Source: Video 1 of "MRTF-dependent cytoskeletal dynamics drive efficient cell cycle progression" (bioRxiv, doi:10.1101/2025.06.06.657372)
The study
The authors inactivate MRTF-A and MRTF-B, partners of the transcription factor SRF, in mouse fibroblasts and epithelial cells, and examine cell shape, the actin cytoskeleton, movement and proliferation.

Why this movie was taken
It belongs to a pair comparing wildtype and MRTF-A/B-null SV40-immortalised mouse embryo fibroblasts (MEFs). The legend covers both movies together; from its order, this one should be the wildtype cells, which carry tamoxifen-inducible Cre and normal MRTF genes. Cells in this comparison were analysed at day 12 after 4-hydroxytamoxifen, seeded sparsely in glass-bottom wells. Single greyscale panel, Phasefocus Livecyte phase imaging, 10x objective, with no fluorescent marker described; brightness reflects optical phase delay, which is larger where a cell is thicker or denser. One frame every 30 min for 96 h; the printed clock runs from 000 to 5760, which fits minutes. Scale bar at lower right, length not stated.

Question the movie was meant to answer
What shapes do these cells have, how do they move, and does their number change over the recording?

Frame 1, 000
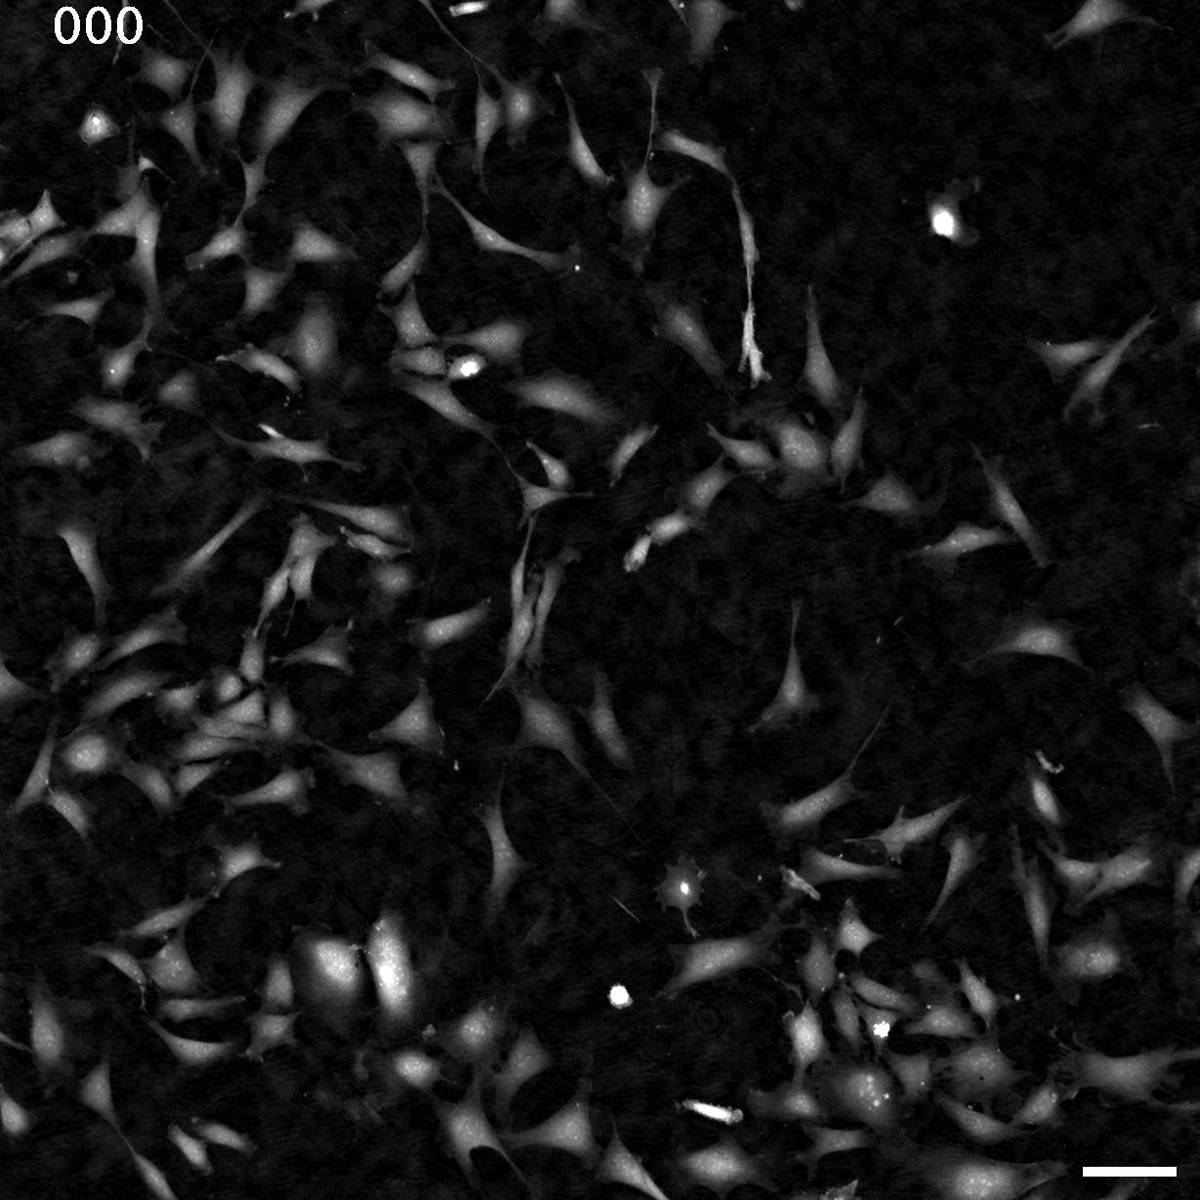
These are mouse embryo fibroblasts, mesenchymal cells that crawl singly by pushing out actin-driven protrusions, gripping the substrate through adhesions and pulling the rear in with actomyosin. MRTF-A and MRTF-B link that machinery to transcription: in fibroblasts generally, they bind G-actin, and when actin polymerises they are freed to enter the nucleus and drive SRF target genes, including actin and many adhesion and contractility genes. SV40 large T disables p53 and Rb, so the cells should cycle with weak checkpoints. The movie asks what shape, motility and proliferation look like, presumably with MRTFs intact, as the reference for the null cells.

At time zero the population is attached, spread and well below confluence, with roughly a hundred or more cells and large open areas. Most are polarised spindles or triangles, thickest around the nucleus where phase delay is greatest and thinning into drawn-out processes; some trail very long, fine tails, suggesting that rear retraction lags behind advance. Neighbours touch and overlap without forming a sheet. Two adjacent cells are far larger and optically denser, probably polyploid, which is plausible after large T expression. The few compact, very bright bodies could be mitotic, dying or loosely attached cells; one frame cannot separate these, nor show movement.

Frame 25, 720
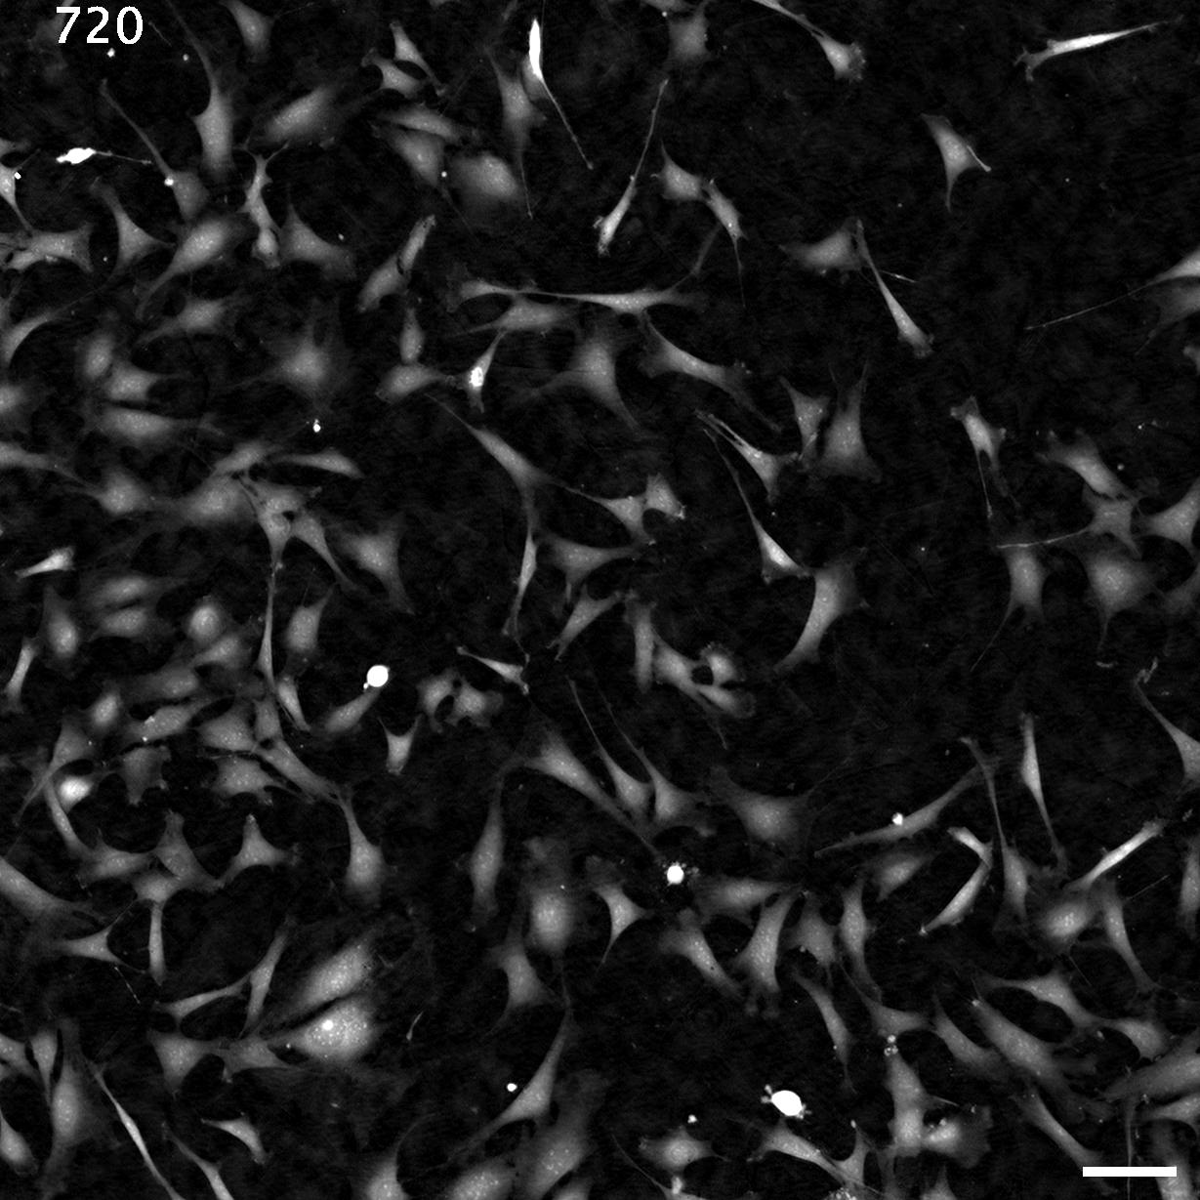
The fibroblasts are crawling, dividing and occasionally dying, while keeping their polarised spindle and triangular shapes. Over 12 h most neighbours have rearranged and cells have entered parts of the sparse region, many trailing fine tails. This fits repeated front extension and adhesion, with rears that release late.

The compact bodies now separate into different fates. One cell, rounded at the start, flattens over about 6 h, so it was probably re-attaching. At clock 480 it and a neighbour that was already spread both contract sharply and move apart, then flatten again by 510–540. No cleavage is involved; recoil after the two came close, as in contact inhibition of locomotion known in fibroblasts (PMC4509518), would explain it, though contact itself is not resolved. Near the lower edge, another cell does divide: it is a sphere at 420, lobed at 480 and two spread cells by 540. A star-shaped spread cell instead collapses by 300 and stays condensed, ringed by fine fibres, through 720, too long for normal mitosis, so it is probably dying.

The two giant cells flatten and lose peak phase density without visibly dividing, probably by spreading. Occupancy looks modestly higher, though migration across the field edges could contribute.

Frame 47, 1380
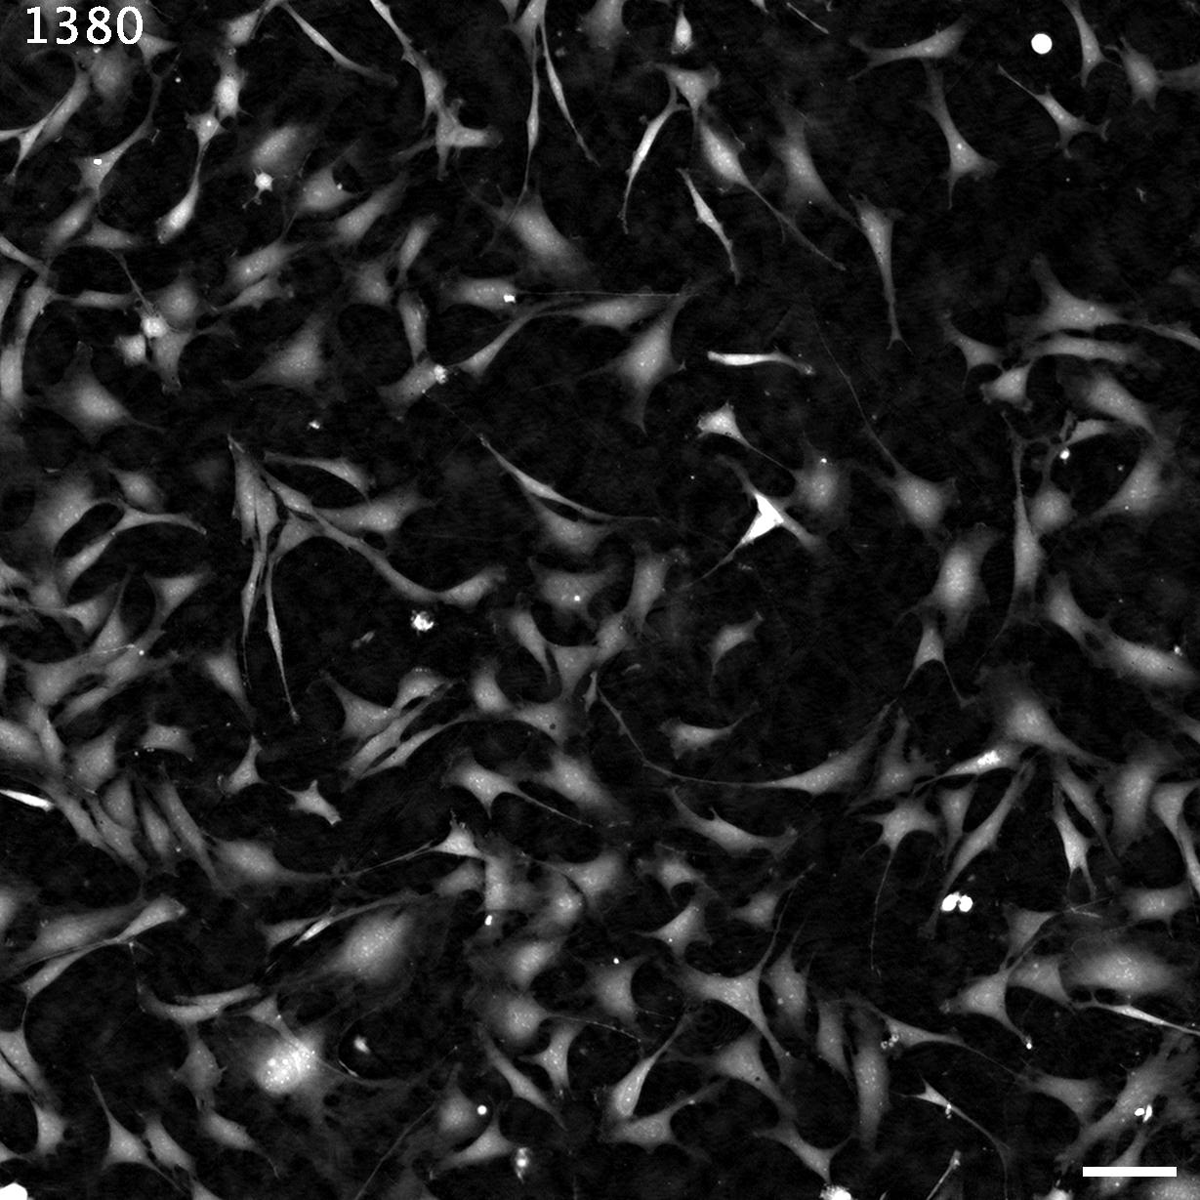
The fibroblasts are proliferating while they keep crawling, and this interval gives the clearest division so far. In the central open area one cell is rounded at clock 1050. It is a pair by 1110, by 1170 two small cells are respreading in its place, and by 1260 they have separated; they are polarised by 1380. Rounding, cytokinesis and re-adhesion therefore take only a few hours, which indicates that cortical contractility and adhesion are working. Touching rounded pairs also appear elsewhere, and the earlier ones soon give way to spread cells. Local crowding in the lower half thus probably comes largely from division, with some immigration.

The condensed cell never respreads: it turns granular and persists, pressed between crawling neighbours, through 1230, which supports death. One of those neighbours rounds at 1200, is a pair at 1230 and is respreading by 1260, so a corpse in contact does not stop mitosis. The corpse has left by 1260, and a similar granular body appears in the left cluster at 1290; it may be the same remnant, dislodged and resettled.

The two giant cells move apart without dividing, consistent with slow cycling or arrest. The others remain spindle-shaped or triangular, with long tails, and form no sheet.

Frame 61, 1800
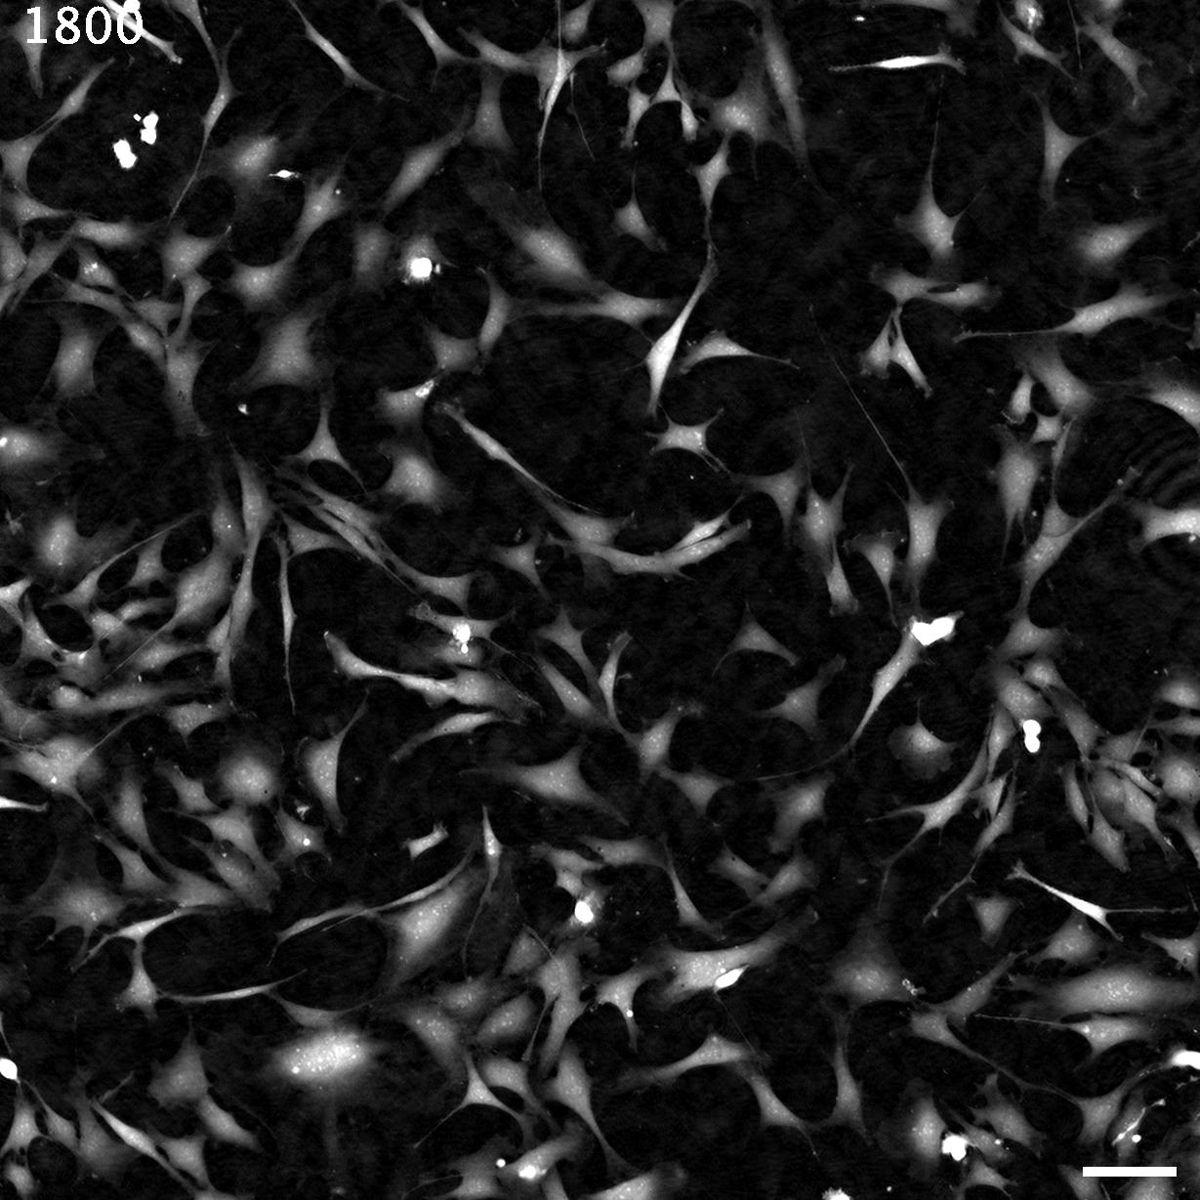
The fibroblasts are still dividing asynchronously, and they enter mitosis straight from a migratory shape. Below the centre, a thin spindle cell thickens at clock 1440, is a compact pair by 1530, and becomes two small respreading cells by 1590. These have parted by 1740, one with a drawn-out process. Adhesions and tails are thus dismantled quickly, presumably as cortical actomyosin rounds the cell, then rebuilt to resume polarity. A round cell at the upper right becomes a pair at 1440 and is respreading by 1530; another on the right goes from round at 1740 to two-lobed at 1800. Such turnover argues against widespread mitotic arrest.

The granular body stays condensed throughout and ends beside a spread cell, strengthening the corpse interpretation; any engulfment would be a guess. The giant cells elongate or shift without dividing. Open ground remains, and most cells keep spindle or triangular shapes, so crowding has not yet visibly halted movement or division.

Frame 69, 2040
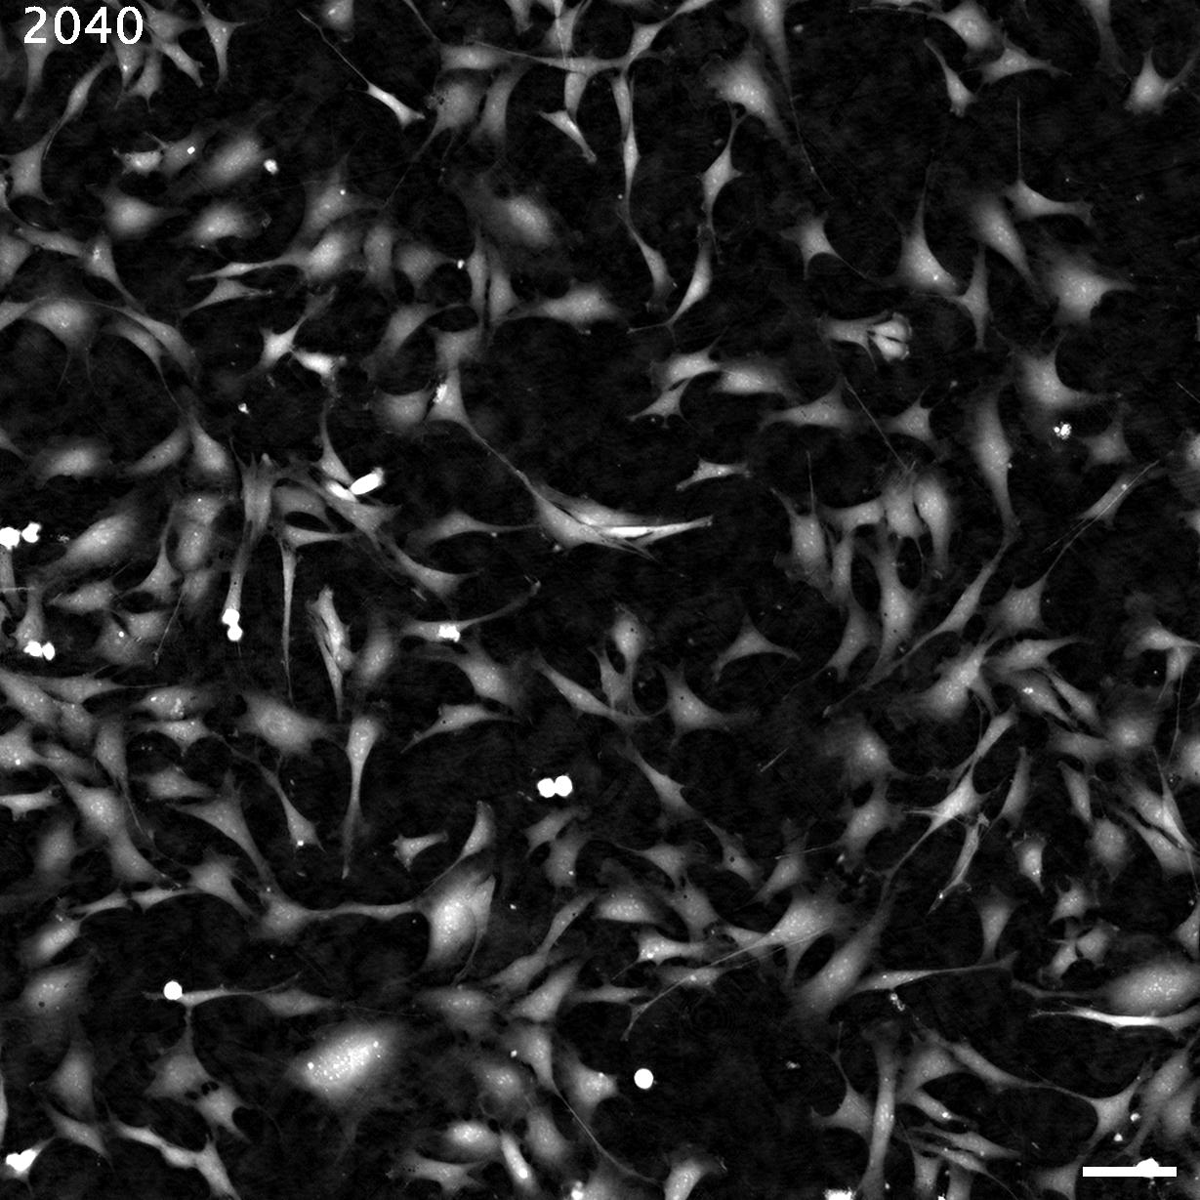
The fibroblasts are passing through a busy run of asynchronous divisions while most keep their polarised spindle shapes. In the upper central gap, two neighbours are round at clock 1830, appear as bright pairs by 1890, and are respreading by 1920, leaving a cluster of small, angular cells. Cytokinesis and re-adhesion there fit within roughly 1–2 h. At the lower left, a cell round at 1890 becomes a beaded, branched form at 1920 and two separating bright bodies at 1950. The beading looks like fragmentation, but the bodies then flatten, so it is better read as blebbing daughters respreading, probably along adhesive fibres left at rounding.

In the left cluster, a long spindle gathers into a round body at one end by 2010 and is two-lobed by 2040, consistent with division before its process is fully withdrawn. Below the centre, another cell goes from round to paired within those 30 min.

The granular body remains condensed, and the lower-left giant cell has not divided. A small round body touching a process nearby has persisted since about 1950; mitosis or death remains open.

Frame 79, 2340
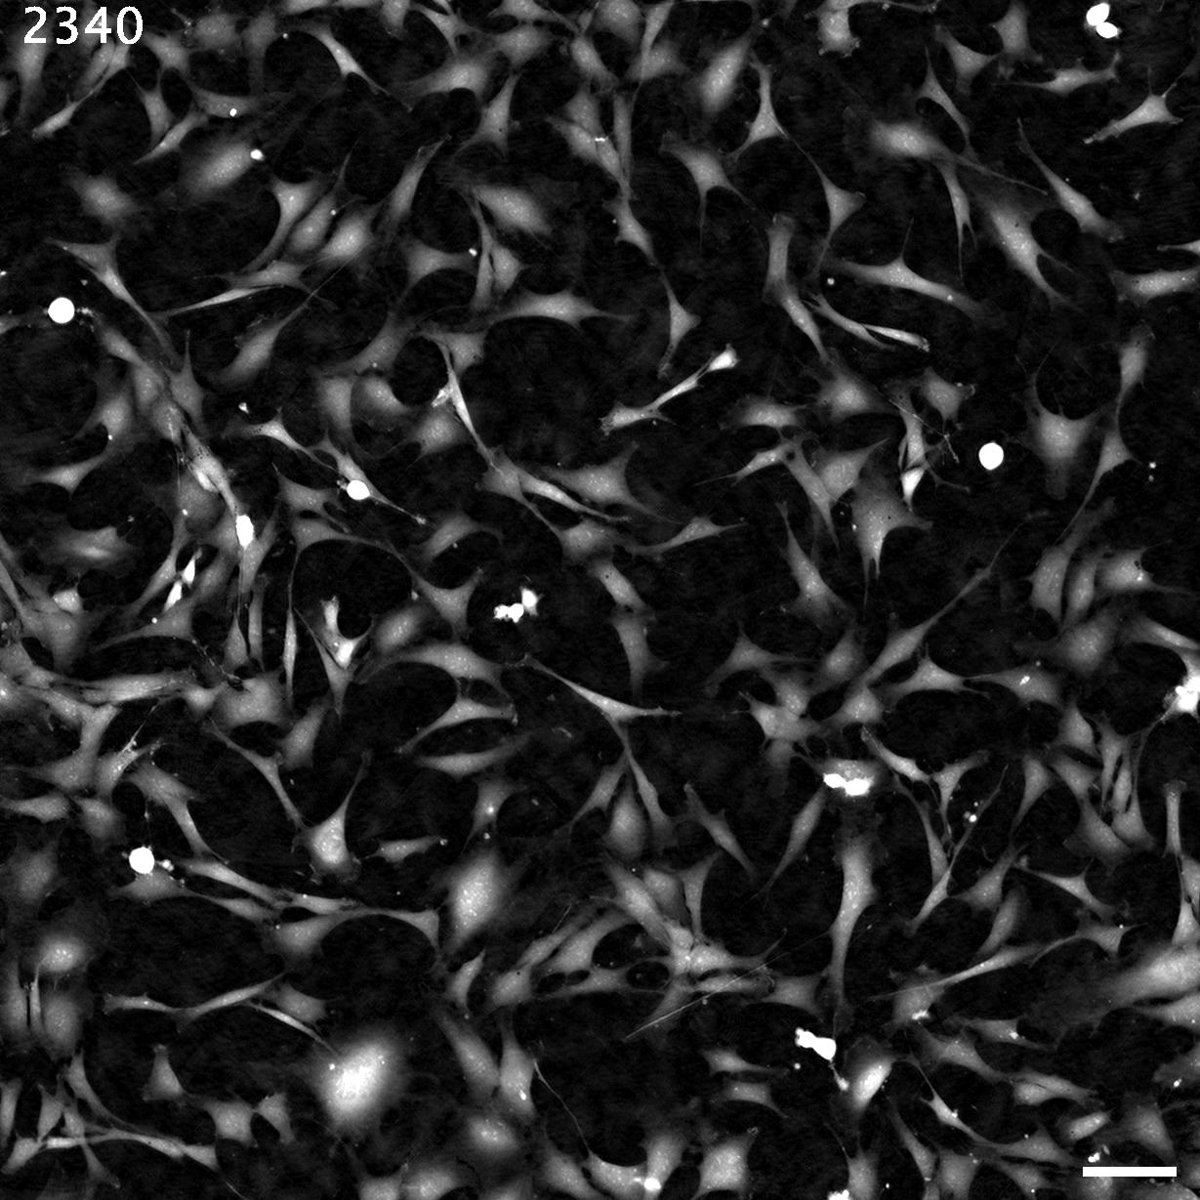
The fibroblasts keep multiplying, and one cell shows plainly how a spindle advances behind a long leading process. In the left cluster its body starts at the upper end, with a process it had been extending downward over the previous hours. The upper attachment lets go by about clock 2070, the body is midway by 2190 and has slid to the far end by 2280, leaving a thin tail behind. It is therefore following its own process rather than turning round: adhesions along the process presumably hold while actomyosin pulls nucleus and rear forward. A drawn-out process is not always a passive trailing rear.

Nearby, a cell round at 2250 is a pair at 2280, and small cells are respreading there by 2340. The cell carrying the granular body contracts at 2220, is round at 2280 and is a lobed, blebbing group by 2310–2340, so it enters and begins to complete mitosis with a corpse attached. The pair below the centre was already elongating by 2100. The unresolved round body by the lower-left process becomes lobed at 2070 and flattens by 2130, favouring mitosis over death.

The lower-left giant remains undivided. Cells occupy the ground more evenly, but gaps persist and no sheet forms.

